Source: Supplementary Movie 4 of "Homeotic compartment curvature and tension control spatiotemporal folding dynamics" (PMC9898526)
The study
The authors film living Drosophila pupae to study how the neck fold forms between head and thorax, and test the roles of genes, tissue tension and tissue shape.

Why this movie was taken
The coverslip used for imaging can flatten the tissue it touches, so pupae were mounted in three ways to change its initial shape. Three labelled panels, top to bottom: with medial flattening, without flattening (coverslip kept off the pupa, oil between), with lateral flattening (pupa mounted slightly sideways). Each is a transverse view of the dorsal neck region along the medial-lateral axis, outer (apical) side up. Grey signal is Ecad::3xGFP, a marker of adherens junctions. The grey bar in the top and bottom panels is probably the coverslip, and the yellow line probably the midline. At the end, coloured lines appear, keyed to 16, 18, 20, 22 and 24 hAPF; they are probably the tracked apical front at those times. The printed clock is in hours after pupa formation (hAPF), from 16:00 to 24:40. The scale bar's length is not stated.

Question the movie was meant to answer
Does the initial shape of the tissue affect how the neck region moves and changes shape over time, and does this differ between positions along it?

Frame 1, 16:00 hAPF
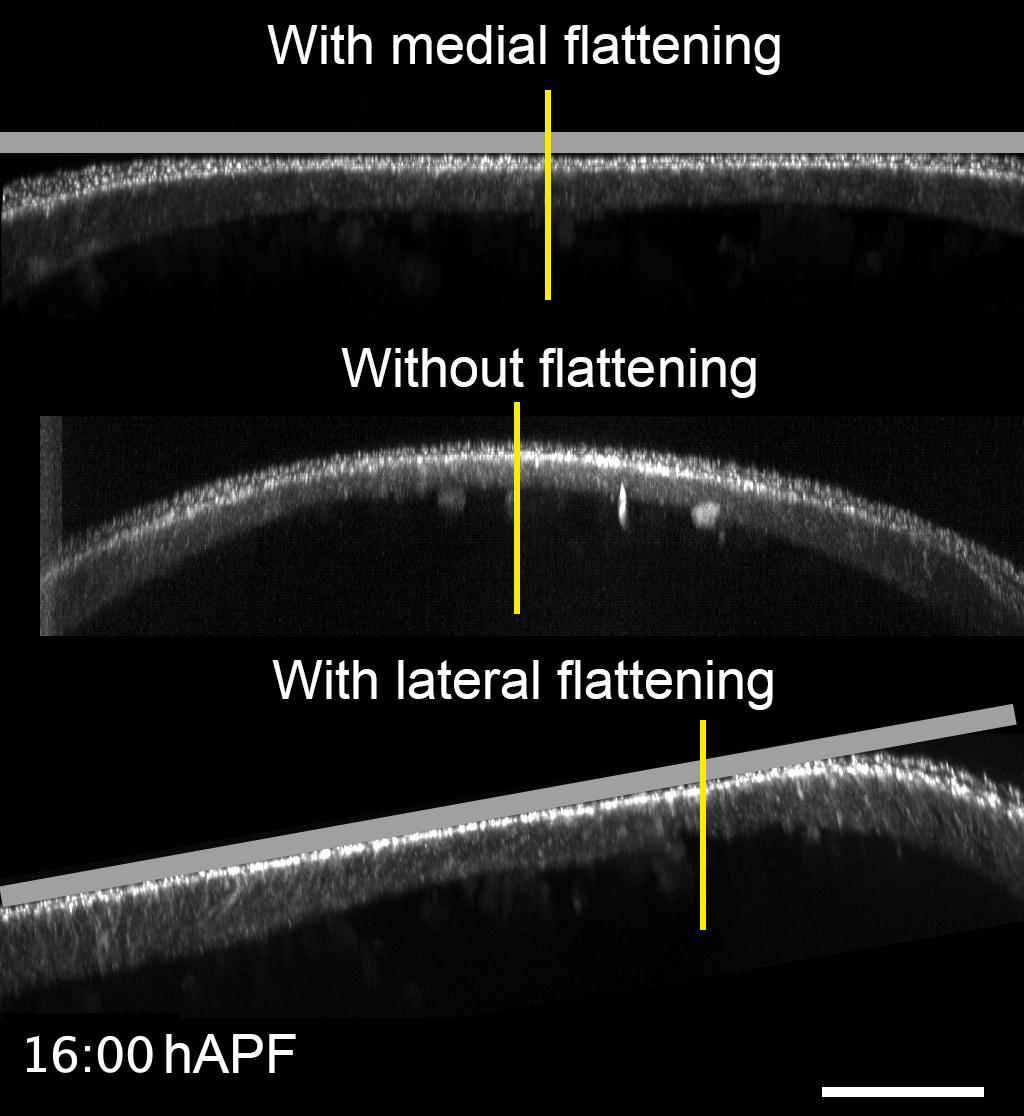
The dorsal neck is an epithelial sheet, one cell thick, joining the pupal head to the thorax. E-cadherin at the adherens junctions couples each cell's contractile actomyosin to its neighbours, so tension can spread across the sheet; Ecad::3xGFP marks this apical belt, with fainter signal along the cell sides below. During metamorphosis the neck sinks inward as a fold. In a curved sheet, tension along the curve produces a net inward force, as in Laplace's law, whereas a flat sheet under the same tension gains almost none. The mounts therefore test whether starting curvature sets where and how fast the neck moves inward.

At 16 hAPF all three necks are still near the surface, with no deep invagination. The unflattened neck arches smoothly across the midline. Medial flattening has made the central region almost straight, leaving curvature toward the flanks. Lateral flattening has straightened one flank through the midline, while the opposite side bends sharply away from the coverslip. There, and in parts of the other pupae, junctional signal spans two levels, possibly because the neck already lies slightly below neighbouring tissue, though projection through depth could look similar. The bright bodies beneath the unflattened epithelium are probably haemocytes or fat body cells. Tension itself is not visible here.

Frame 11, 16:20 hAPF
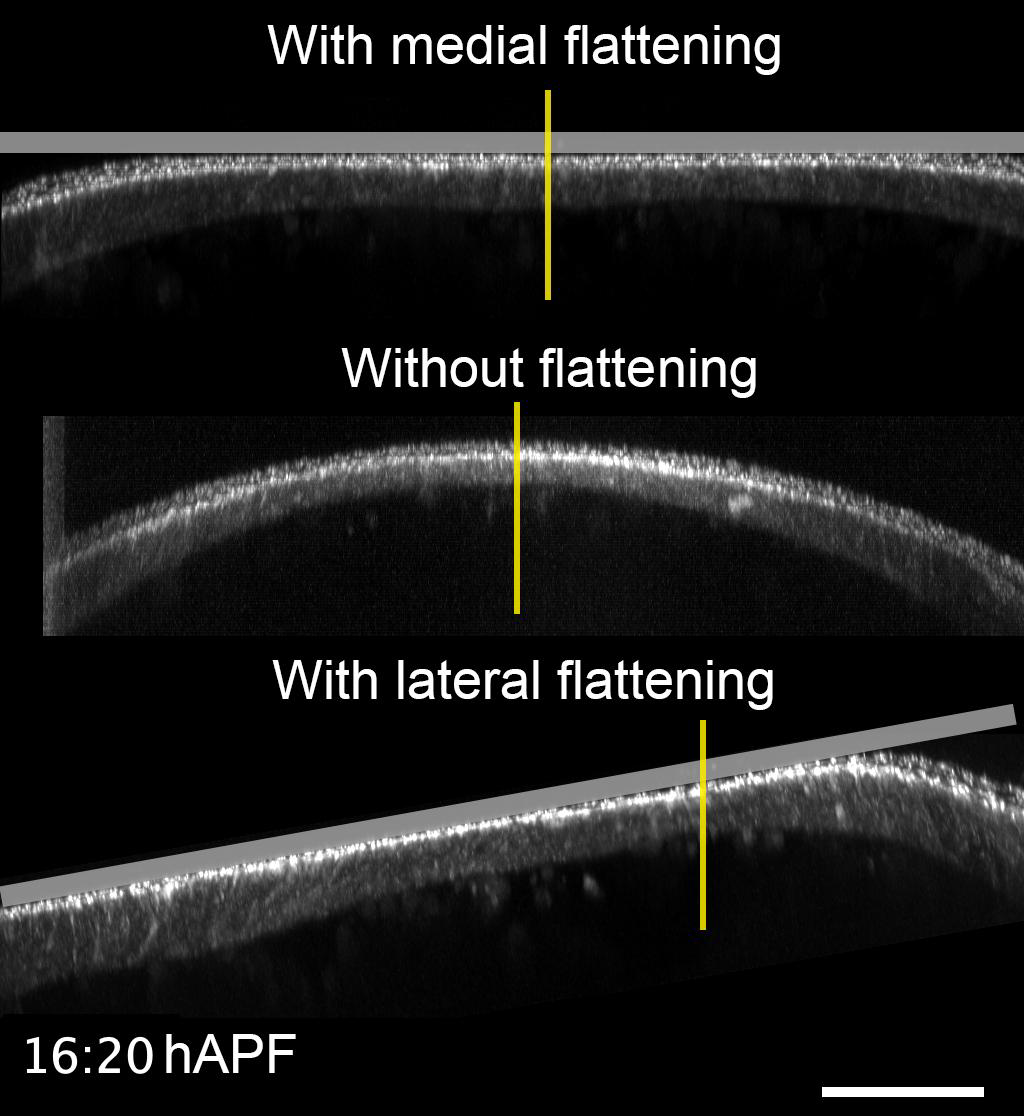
The neck epithelium holds its shape over these 20 minutes in all three mounts: the junctional belt keeps its arch or flattened profile, and neither its apical front nor its basal edge shifts clearly inward. Any active tension is therefore still balanced by the tissue's resistance and attachments, or inward movement is too slow to resolve over this interval. This stable start matters, because later differences can be measured from the shape each mount imposed.

What does change lies beneath the sheet. Under the unflattened neck, the bright elongated body is gone, and of the two bodies on that side only a rounded one remains, slightly farther from the midline than the rounded one seen at the start. New small bodies appear under the laterally flattened neck. Such turnover suggests loose cells moving through the body cavity, although individuals cannot be matched between frames. Being smaller than the epithelium is thick, they are more likely haemocytes, perhaps carrying fluorescent debris, than the much larger fat body cells. Isolated pre-pupal haemocytes crawl at 0.25 to 0.73 µm/s [PMC3252279], fast enough for such a cell to be replaced between frames.

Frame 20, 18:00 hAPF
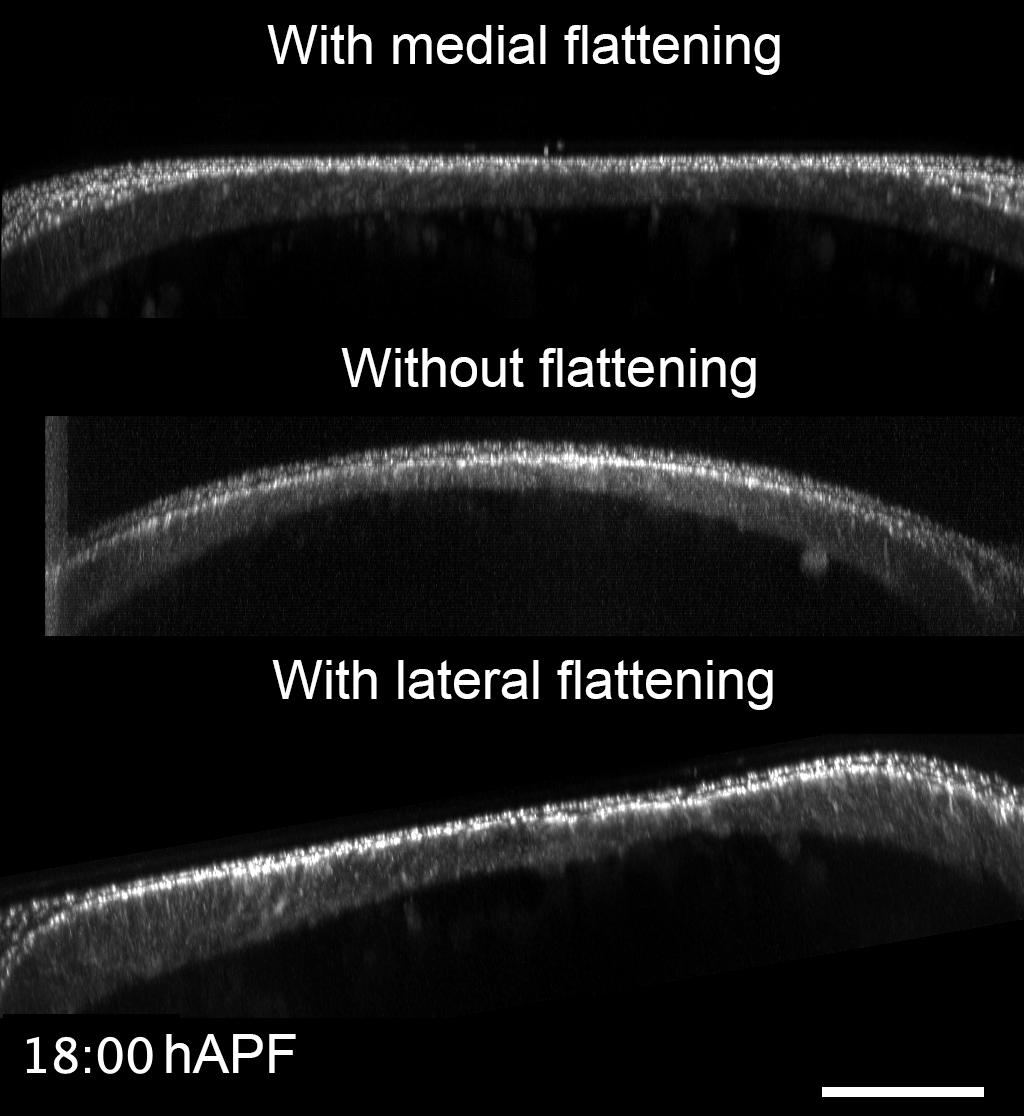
The neck epithelium has begun to sink, first in lateral regions where the sheet curves. With medial flattening, the deeper junctional front and the basal edge move inward together at both flanks, so the sheet is being displaced rather than just thinning, while the flat centre stays almost level. With lateral flattening, the far end of the flattened flank bends inward from about 17:20, leaving other junctions near the surface. These widening gaps support the earlier idea that the two levels are sinking neck and higher neighbouring tissue.

This pattern fits tension acting on curvature: actomyosin pulling along a bent sheet would give an inward force, but little where it is straight. The fit is imperfect. The sharply bent opposite flank has moved little, and a shallow dip has appeared near the midline of the laterally flattened neck. Without flattening, the arch sinks at most slightly. Stronger contractility or weaker resistance laterally could also contribute; neither is visible here.

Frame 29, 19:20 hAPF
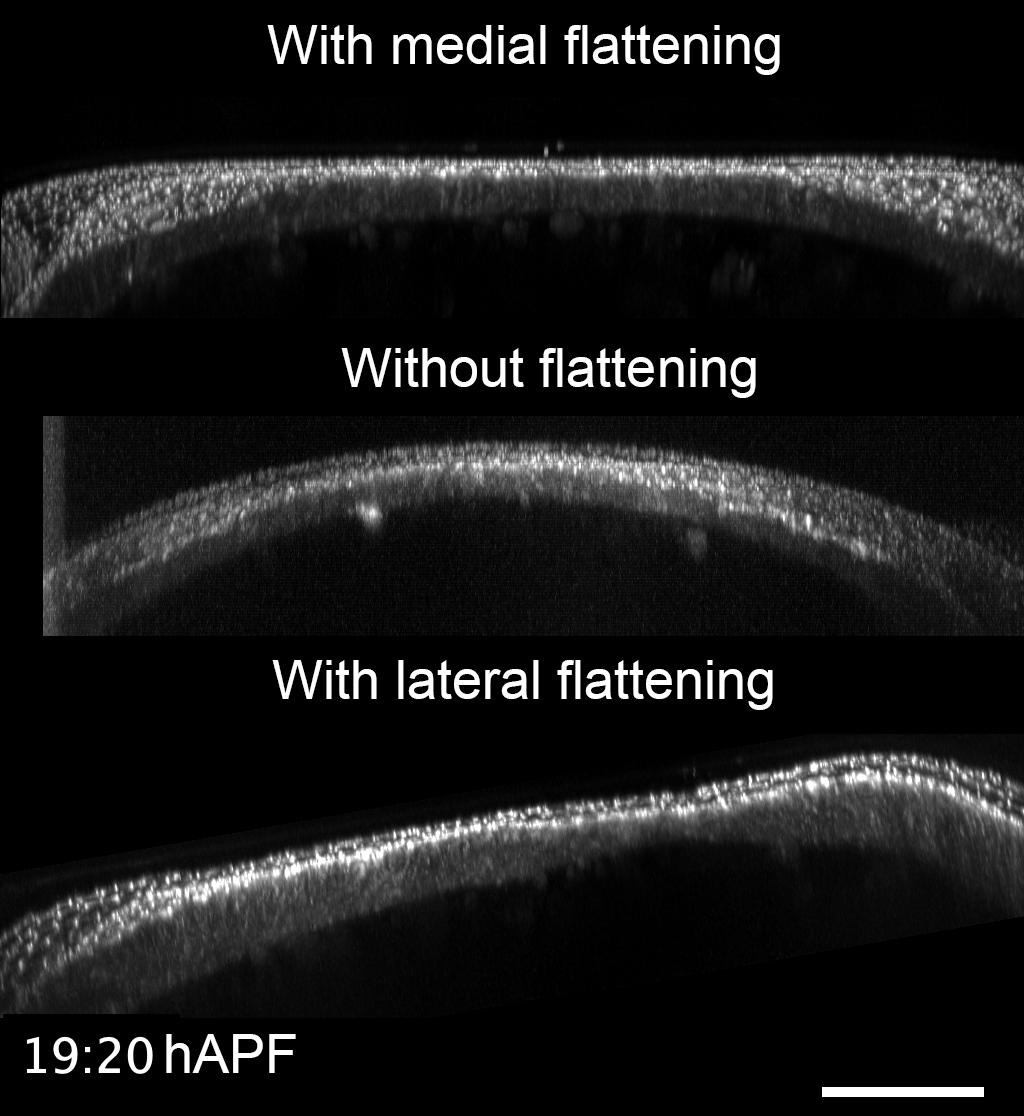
The neck is now folding inward along both flanks of the medially flattened and unflattened pupae, and sinking spreads toward the midline. Medial flattening gives the deepest flanks: the junctional front drops well below the surface while the straight centre barely moves. Abundant Ecad puncta fill the widening wedge between, probably the junctions of cells lining the fold walls as neighbouring tissue is drawn down with the neck.

The unflattened neck, nearly still at 18:00, begins to separate from the surface on one flank by about 18:40, then on both. On that first flank the front drops about twice as far as the basal edge, and the faint layer between them thins by roughly a third, so these cells are probably shortening as well as sinking.

With lateral flattening, the far end of the flattened flank keeps bending inward, and its straight stretch opens only a thin gap. The sharply bent side still lags: its two junctional levels, already distinguishable at the start, stand out more clearly by 19:20, but the sheet there stays close to its starting height. The most curved region is thus among the slowest, which curvature alone does not explain. The unflattened midline is also arched, yet sinks less than its flanks. Stronger lateral tension, or firmer attachment medially and on the bent side, may add to the effect, though neither is visible here.

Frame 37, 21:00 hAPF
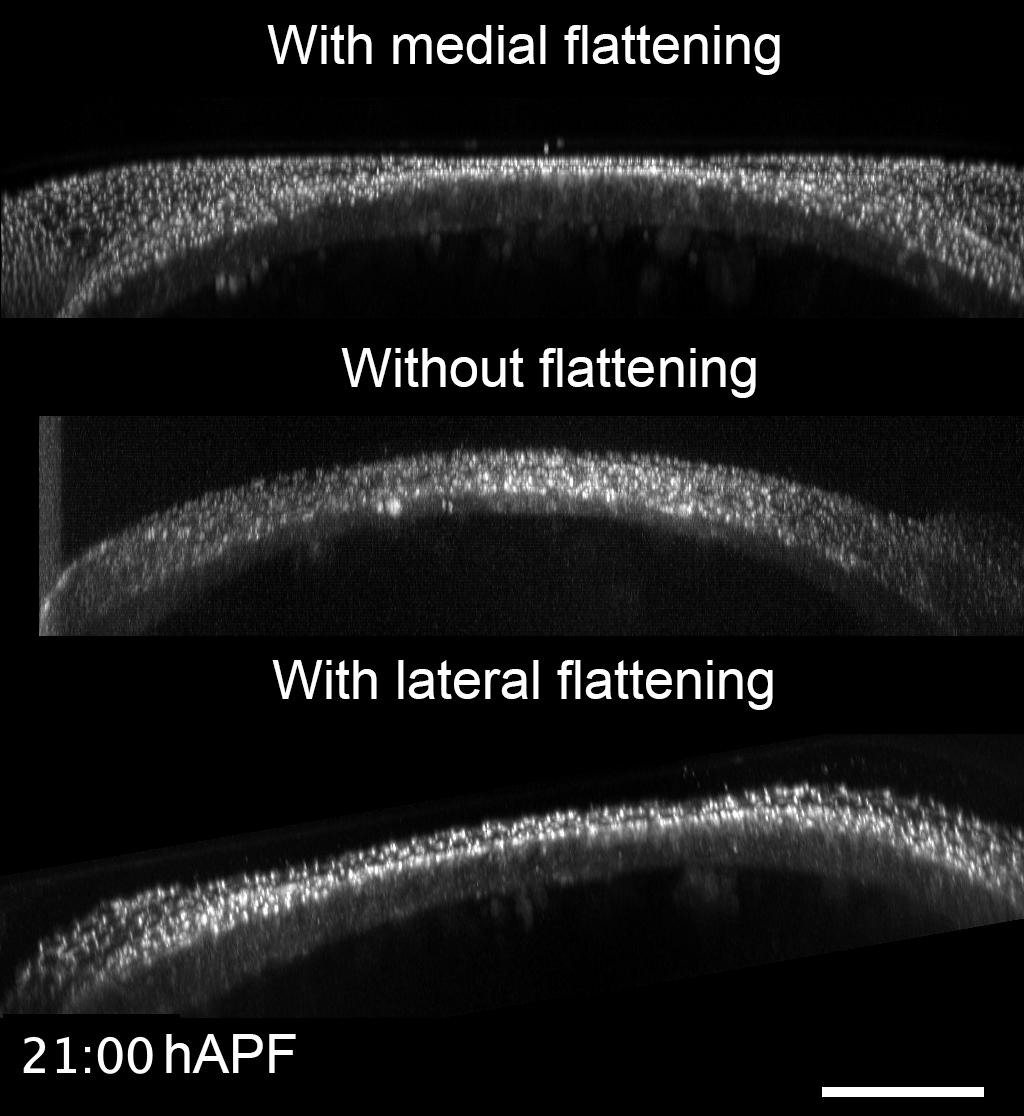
The neck's inward movement has spread from the flanks toward the midline, and the three necks are converging on an arch. With medial flattening, the deepening flanks leave only a short straight central stretch of junctions close to the surface. This fits a self-propagating process: sinking flanks bend the edges of the flat region, so tension there gains an inward component.

Without flattening, the midline now sinks clearly too. Ecad puncta spread through a broad band there. The basal edge follows most of the front's descent and the fainter layer beneath thins only a little, so these cells are mainly displaced rather than shortened. The earlier medial lag was therefore largely a delay, which initial curvature alone does not explain.

With lateral flattening, the sharply bent side, nearly still until 19:20, lets go abruptly. By 20:00 its outer tissue, junctional front and basal edge have all dropped together from the faint outer boundary, probably the pupal cuticle, while specks left near that boundary stay in place. The side then sinks faster than the rest of the sheet, and the shallow dip near the midline smooths into a convex arch. So sudden a start suggests release of an attachment that had held a tensed sheet. In the pupal wing, apical matrix ties the margin to the cuticle, and cutting it makes the epithelium retract within seconds [PMC4574473]. Whether the same happens here is a guess, and the mount itself could have caused the separation.

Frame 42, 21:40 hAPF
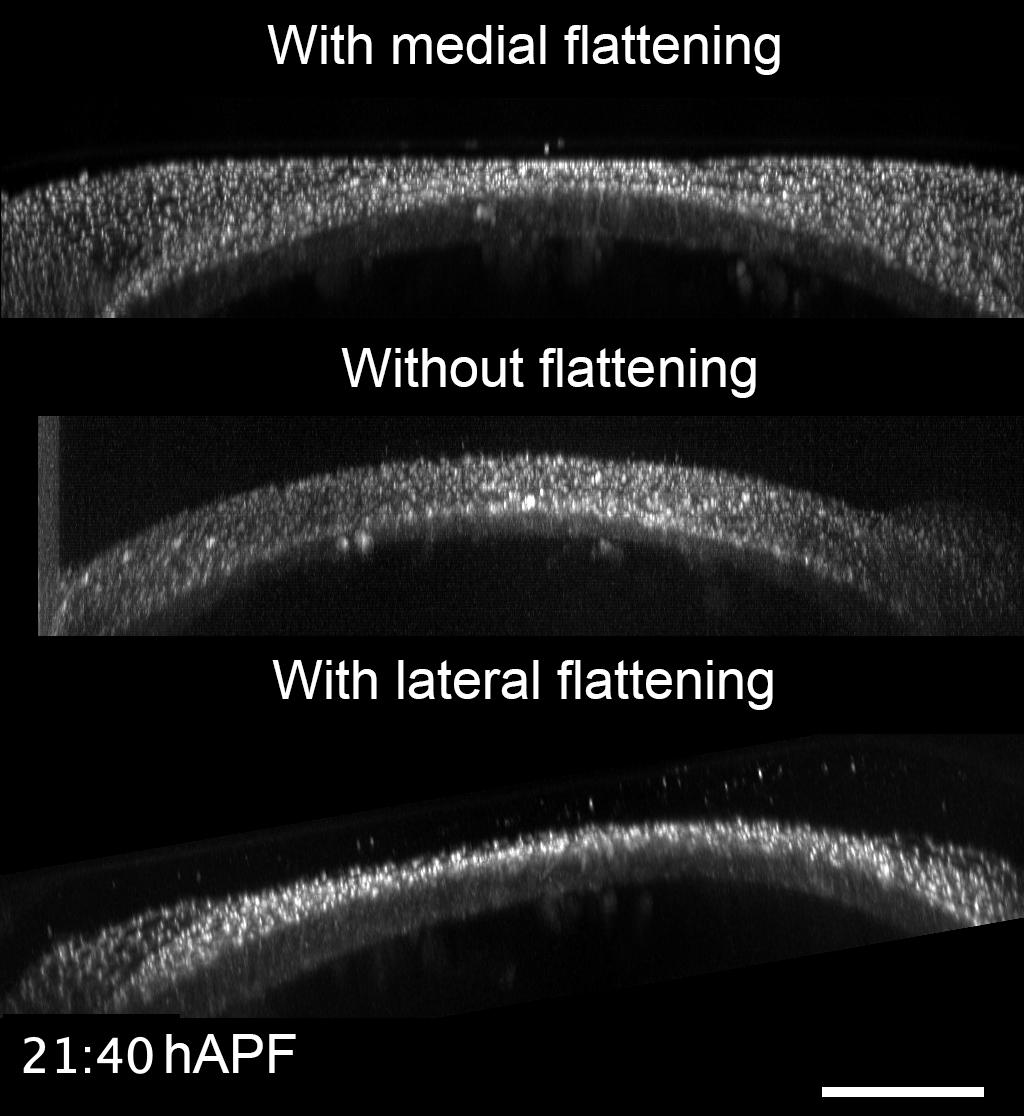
The neck fold now reaches the midline with medial flattening. The last straight stretch of deep junctions has left the surface, so the neck front forms a continuous arch while neighbouring tissue stays flat just under the cuticle. The basal edge sinks too, so the cells are being displaced, not merely shortening. This late arrival at the centre supports inward force building as the sinking flanks bend the flat region, though a later medial rise in contractility would look similar.

Without flattening, the neck front sinks further along the whole arch, including the midline, and surrounding tissue drops only slightly.

With lateral flattening, the sheet withdraws further from the cuticle on the formerly sharply bent side. Small Ecad::3xGFP specks stay almost fixed in the gap, probably membrane remnants left on the cuticle or in the fluid beneath it. The outer junctional level there separates and merges repeatedly, so some of this drop may be tissue shifting inside its case rather than steady folding.

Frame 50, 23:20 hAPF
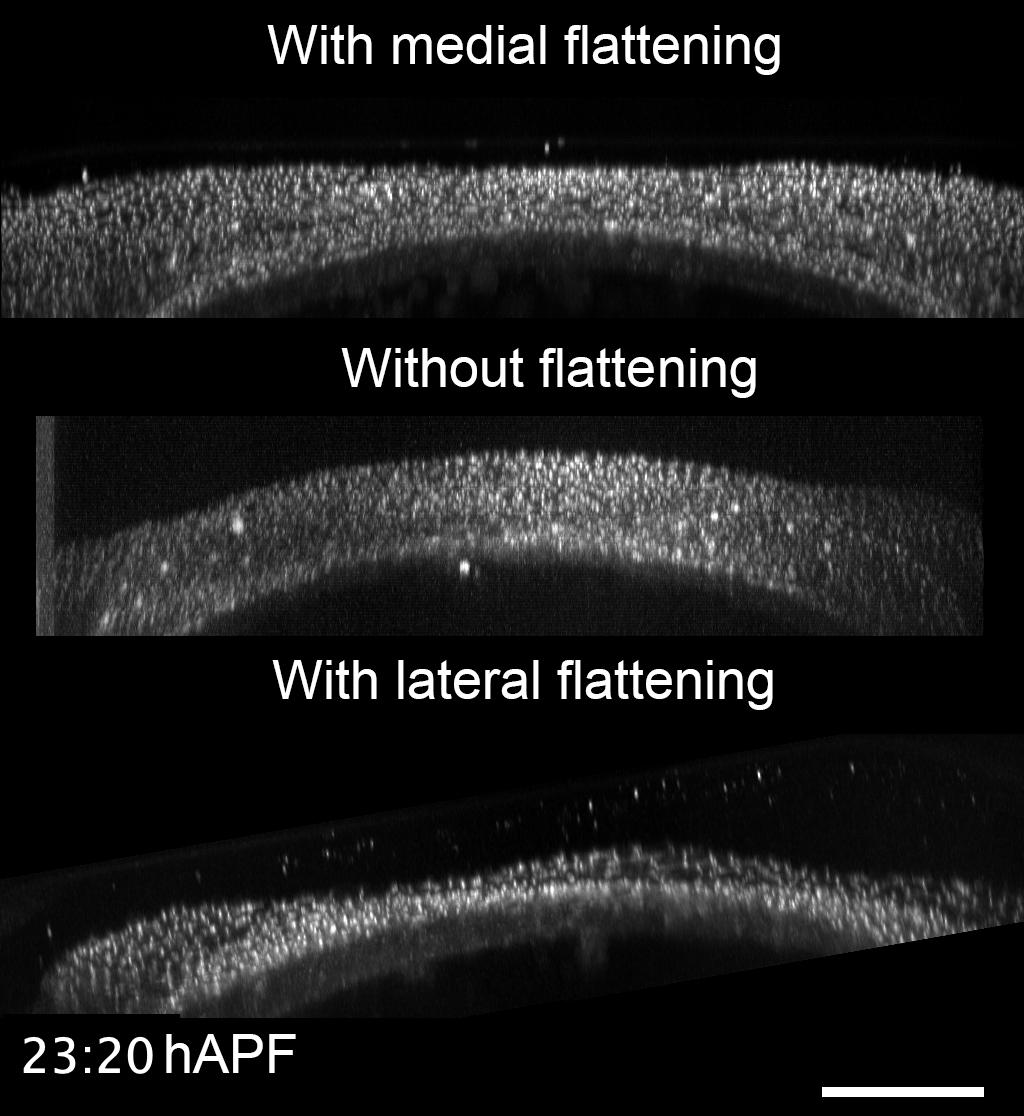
The neck front is now sinking at the midline in all three pupae, so the fold is becoming one continuous trough across the back. With medial flattening, the formerly straight centre descends steadily, and the basal edge drops with the junctions while the outer tissue stays near its original level. The widening band of Ecad puncta between them is probably more tissue lining the fold walls. Without flattening, the midline front lies farther below its surroundings, consistent with its earlier start there: starting shape appears to affect timing more than whether the centre folds.

With lateral flattening, two junctional levels part again near the midline by 22:40, as the sheet takes another large step down, and this time they stay apart. The gaps seen there earlier were narrow and closed by 21:40; this wider, lasting one shows true folding, on top of whole-tissue withdrawal from the cuticle, which now includes the flattened flank. Part of that flank still shows little separation. Tension on the evolving arch would explain the continued sinking, but force is not measured here.

